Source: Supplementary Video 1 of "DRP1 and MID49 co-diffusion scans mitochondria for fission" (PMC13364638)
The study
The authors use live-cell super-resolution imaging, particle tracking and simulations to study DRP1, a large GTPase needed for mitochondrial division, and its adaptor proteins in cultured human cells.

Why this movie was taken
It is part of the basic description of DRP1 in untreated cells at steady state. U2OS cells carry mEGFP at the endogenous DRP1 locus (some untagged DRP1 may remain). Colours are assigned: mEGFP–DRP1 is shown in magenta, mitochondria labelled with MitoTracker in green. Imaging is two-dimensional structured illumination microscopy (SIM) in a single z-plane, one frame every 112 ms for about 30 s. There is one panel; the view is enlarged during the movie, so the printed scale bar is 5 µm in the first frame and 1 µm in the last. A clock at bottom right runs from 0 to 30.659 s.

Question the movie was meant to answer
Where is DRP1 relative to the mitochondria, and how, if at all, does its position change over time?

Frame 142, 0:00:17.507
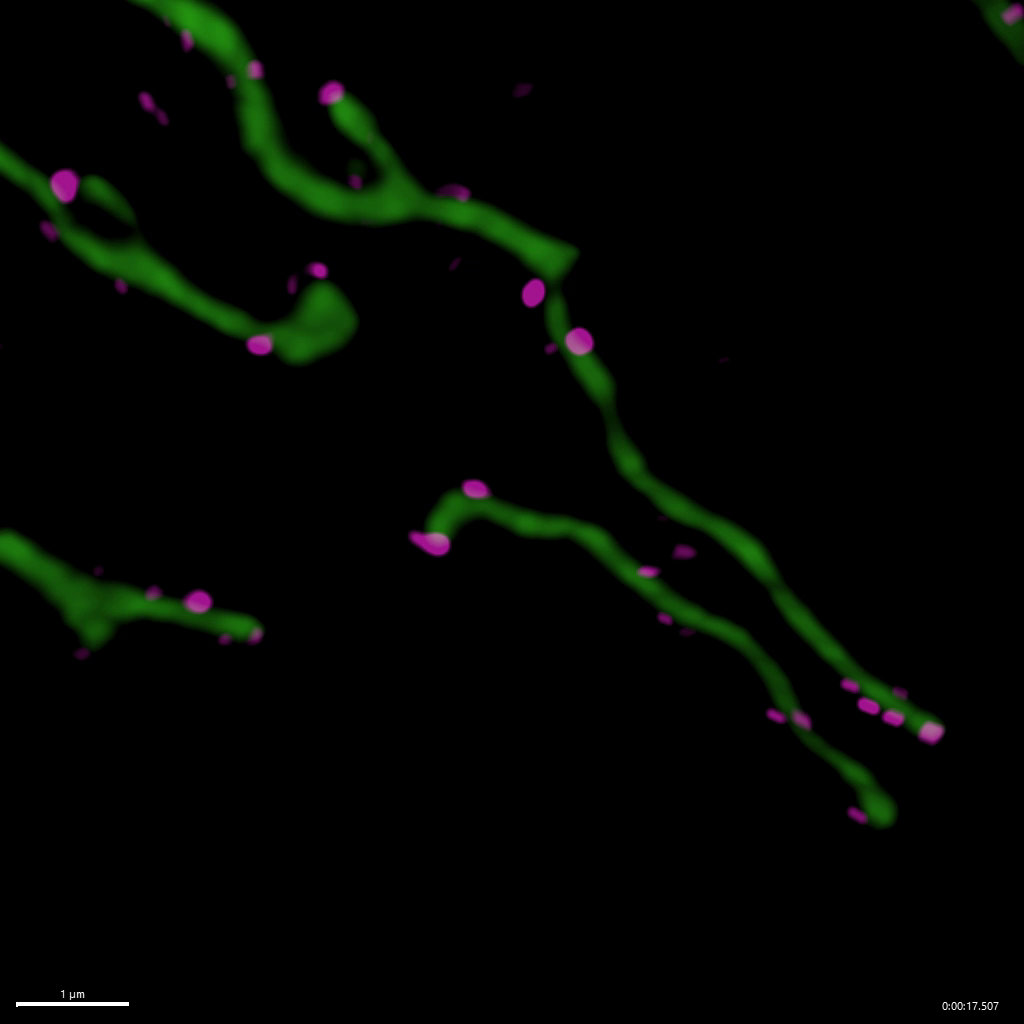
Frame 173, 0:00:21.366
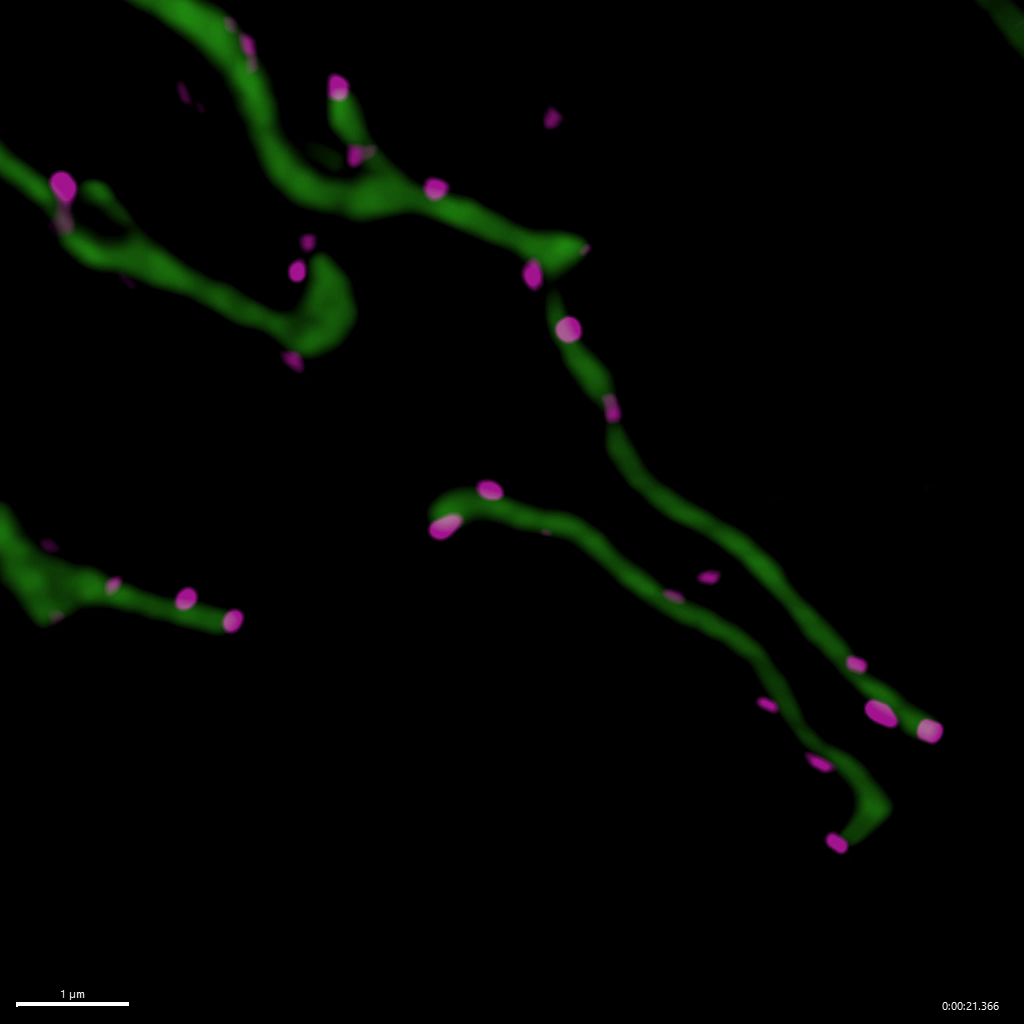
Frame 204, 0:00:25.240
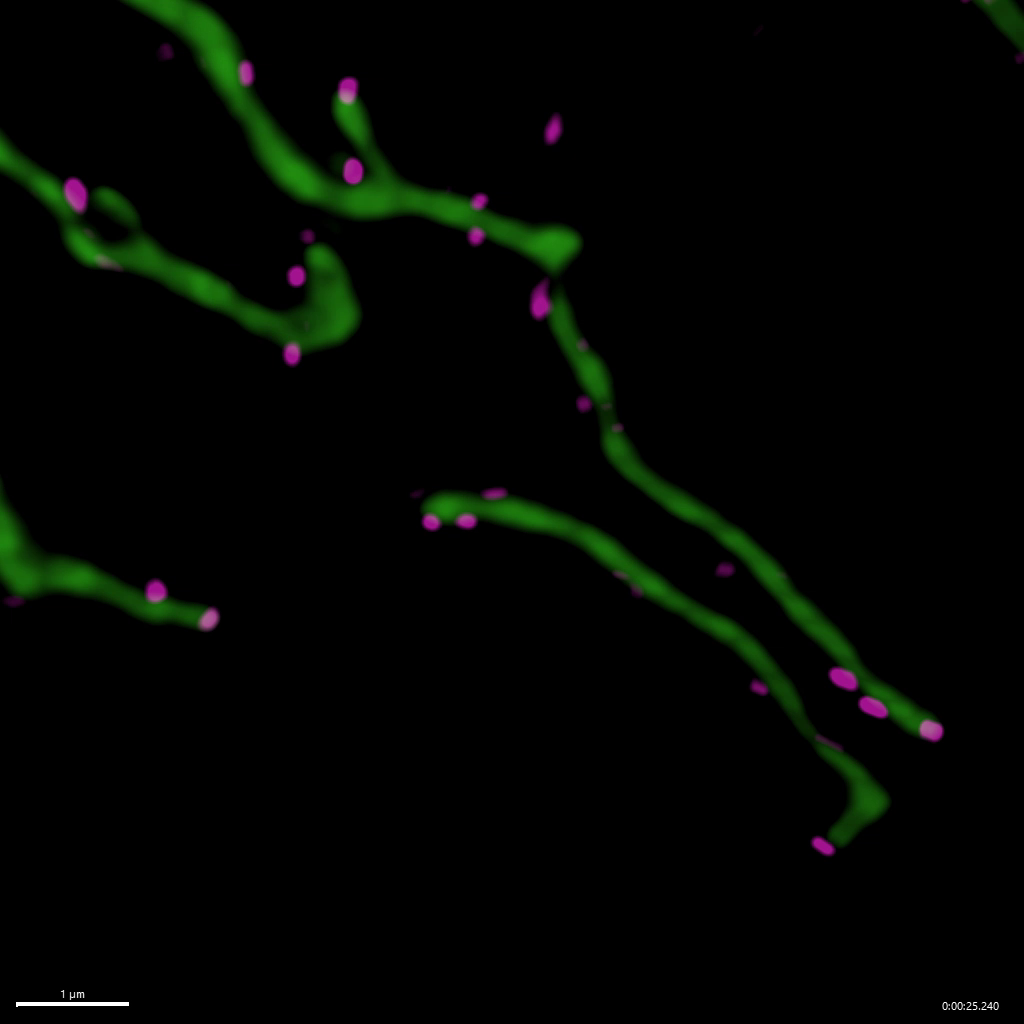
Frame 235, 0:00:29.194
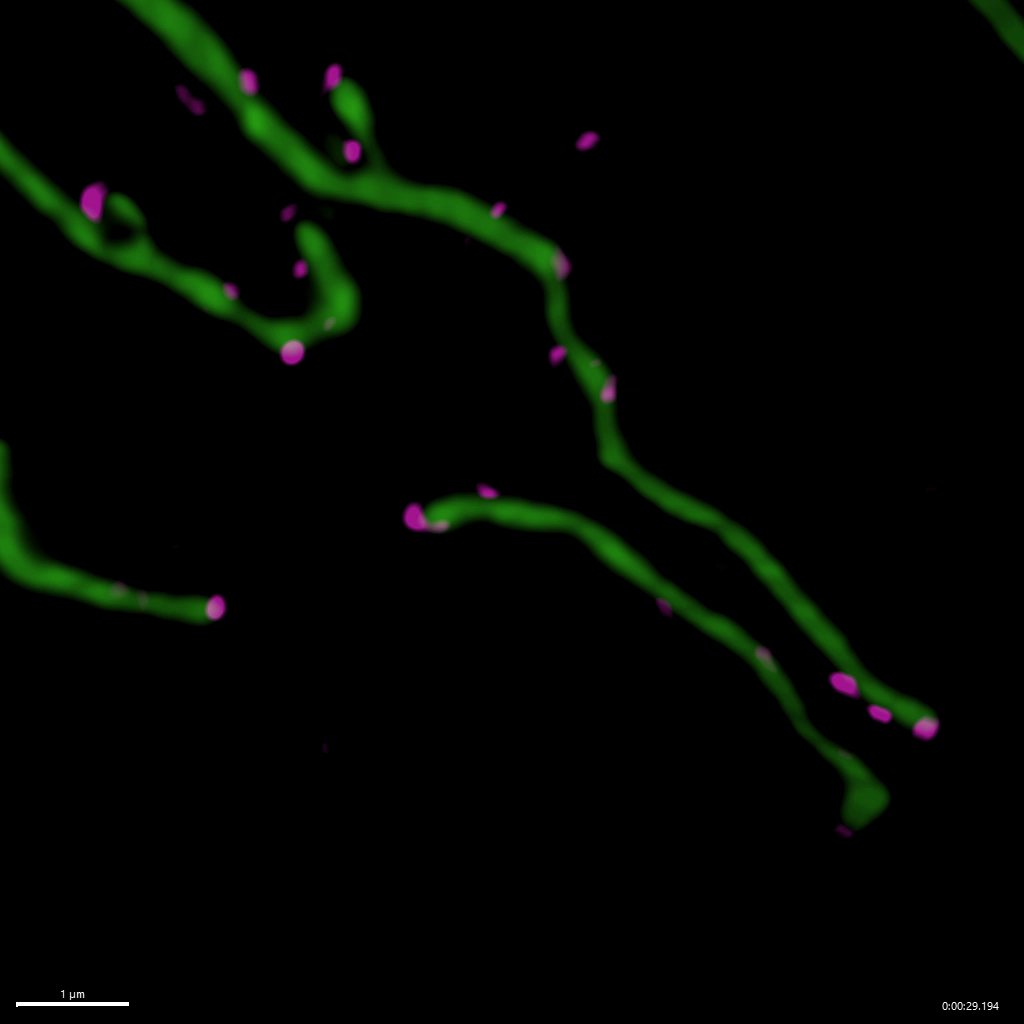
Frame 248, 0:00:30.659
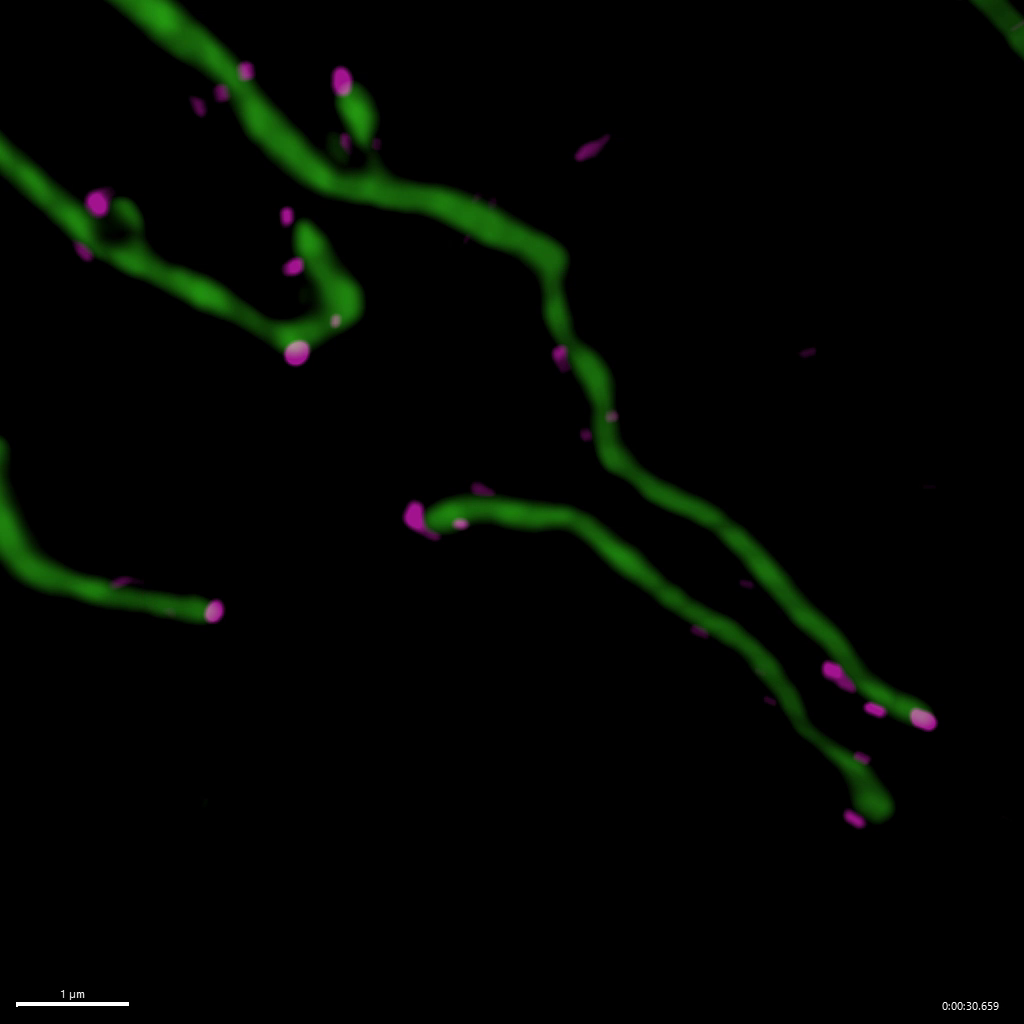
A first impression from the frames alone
A mitochondrial neck loses its signal between two large DRP1 assemblies, then is bridged again and thickens as DRP1 leaves. Seen: MitoTracker is interrupted at about 21.6-21.9 s with a large DRP1 assembly on each side. A thread is back by about 22 s, the neck pinches again near 25 s, and by 29 s it is a smooth, thicker tubule while the large assemblies have shrunk or moved away. The ends never retract. Inference: this could be an abortive, reversible constriction, or a very brief matrix separation followed by refusion. DRP1 leaving as the neck recovers suggests constriction can be undone. A focus dip is the main alternative, although both DRP1 assemblies stayed visible through the gap.

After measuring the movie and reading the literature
A mitochondrial neck thins, blinks out, then recovers
At one neck in one cell, a mitochondrion appeared to thin until its dye signal vanished twice, each time for under a second, and then to thicken over about four seconds without visibly dividing; the first blackout coincides with a dip in mitochondrial brightness across the whole field, so tilting or loss of focus is not excluded.

A mitochondrion about to divide has to narrow. The question is whether a very narrow site can go back. Two tests would decide it, volumetric imaging and an outer-membrane marker, and neither can be run on this single-plane, one-dye movie. What follows concerns 1 neck in 1 cell.

The neck below the pointed corner does lose its MitoTracker signal, twice. Connection strength averages 39 in frames 49-120, drops to about 12 by frame 158, is zero at 175-178 (about 0.45 s), returns to about 9, nears zero again at 198-204 and ends near 48. Apparent width goes from 150 to 80 to 170 nm, the middle value below reliable resolution. The ends never retract; in Video 2 a real division opens to 136 px. Thinning starts about 2 s before the window given, as the tubule bends into a corner.

The complete gap at 175-178 falls at the lowest MitoTracker brightness of the whole field (0.85 of start; neighbouring tubule 0.75). Dimming does not explain everything: the neck was already thin with the field at 0.90 and is nearly black again with the field steady at 0.92, and frame-to-frame changes do not follow the field (r = 0.06). Against real narrowing, the slow trends do follow the field (r = 0.61) and the corner (r = 0.90), the corner stays dim throughout, and a second neck on this tubule is thinnest at the same time. Tilt stays open. Five other short dye breaks occur elsewhere in the movie, and Video 3's similar gap closes as its field brightens. None of 3 other movies gives a clean repeat.

DRP1 does not bracket the gap: it is about 160 nm away, and lowest on the neck at that moment. It was nearer, about 80 nm, when thinning began. Within 400 nm DRP1 falls as the neck recovers (r = -0.79), but within 106 nm it rises (r = +0.87). Large assemblies also flanked the neck while it was wide, and the second neck recovers with DRP1 on it. DRP1 departure as the cause is untested and not supported.

The best account, at about 55%, is a thin neck at a bend that relaxed without visibly dividing, its dye pushed under the black level by a brightness dip. Membrane continuity and cause are unmeasured.

Fig. 1b shows this region as one still; the passages read describe no recovery. Reversible matrix constriction and constrictions that do not divide are known (PMC5472732, PMC4755738). This is one ordinary, partly confounded example.

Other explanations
(a) Neck leaves the focal plane and returns, constant calibre: about 30%. For: whole-field minimum at the first gap; tubule below 0.75; corner dim (0.65-0.70) at 177-203 and recovering with the neck (r = 0.90); second neck covaries. Against: field normal at the second minimum; apparent width halves, though clipping also narrows dim profiles. Visible DRP1 nearby does not exclude it, since DRP1 was not at the neck in the gap.
(b) DRP1-driven constriction reversed when DRP1 leaves: about 10%. For: DRP1 within 400 nm is high when thin (139) and falls to 56 on recovery; DRP1 lay about 80 nm from the neck at the onset; correlation strongest (-0.77, 50 px) with DRP1 leading by 15 frames. Against: DRP1 on the neck is lowest in the gap and rises on recovery (+0.87 within 12 px); flanking DRP1 was abundant (107) for frames 49-120 while the neck was wide; in Video 2's 1 true fission DRP1 sat on the gap (grey values are not comparable between movies).
(c) Inner-compartment constriction with intact outer membrane: about 4%; would need an outer-membrane marker.
(d) Fission and refusion within 0.5 s: about 1%; no retraction, black run at most 8 px.
(e) Repeated frames or channel bleed: rejected; no repeats in the zoomed part, DRP1 contribution subtracted.

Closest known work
PMC5472732 (opened, passages), the nearest: spontaneous, repetitive, reversible constriction of the mitochondrial inner compartment in neurons, also 293T, HeLa and HepG2. Same: matrix signal narrows focally and recovers without division. Differs: beads-on-a-string bulging, potentiated by dominant-negative Drp1, calcium and outer membrane examined; here 1 neck at a bend, with endogenously tagged DRP1 seen at about 0.1 s.
PMC4755738 (opened, passages): U2OS GFP-Drp1; mature Drp1 need not lead to fission; non-productive puncta sites are constricted (215±50 nm); of three actin-marked constrictions two did not divide. Same: constriction without fission. Differs: constrictions carried Drp1; recovery of calibre not described in the passages read.
PMC10998583 (search abstract only): tensile force draws thin tubules that divide with DRP1, and can decouple the two membranes. Differs: ends in fission.
PMC9410301 (search abstract only): transient constrictions without DnmA in a fungus.
PMC13364638, the source (opened): productive fissions.
A study of membrane tension and relaxing constrictions was remembered as a lead; searches did not return it.
Left as new: only the local DRP1 record beside one reversible neck.

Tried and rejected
Repeated frames: none in the zoomed part. Field dimming as the whole cause: unlikely, since the second minimum has none and the offset needed is implausible, though it plausibly completes the first gap. DRP1 on both rims of the gap: rejected. 'DRP1 leaves, neck recovers': sign changes with radius; at a fixed position too, DRP1 within 15 px is 1.3 in the gap, 6.8 at the second minimum and 9.8 after, whereas within 50 px it falls from 162.5 to 61.9. Second neck about 130 px lower on the same tubule (1 more neck): 13 at 157-174, 11 at 175-178, 28 at 179-197, 59 at 221-248, with DRP1 on it at about 170-190. It recovers with DRP1 present, against departure being needed; but its shared minimum also counts against my own reading, by supporting a common brightness or focus component. Positive control: the gap measure finds the true fission in Video 2.

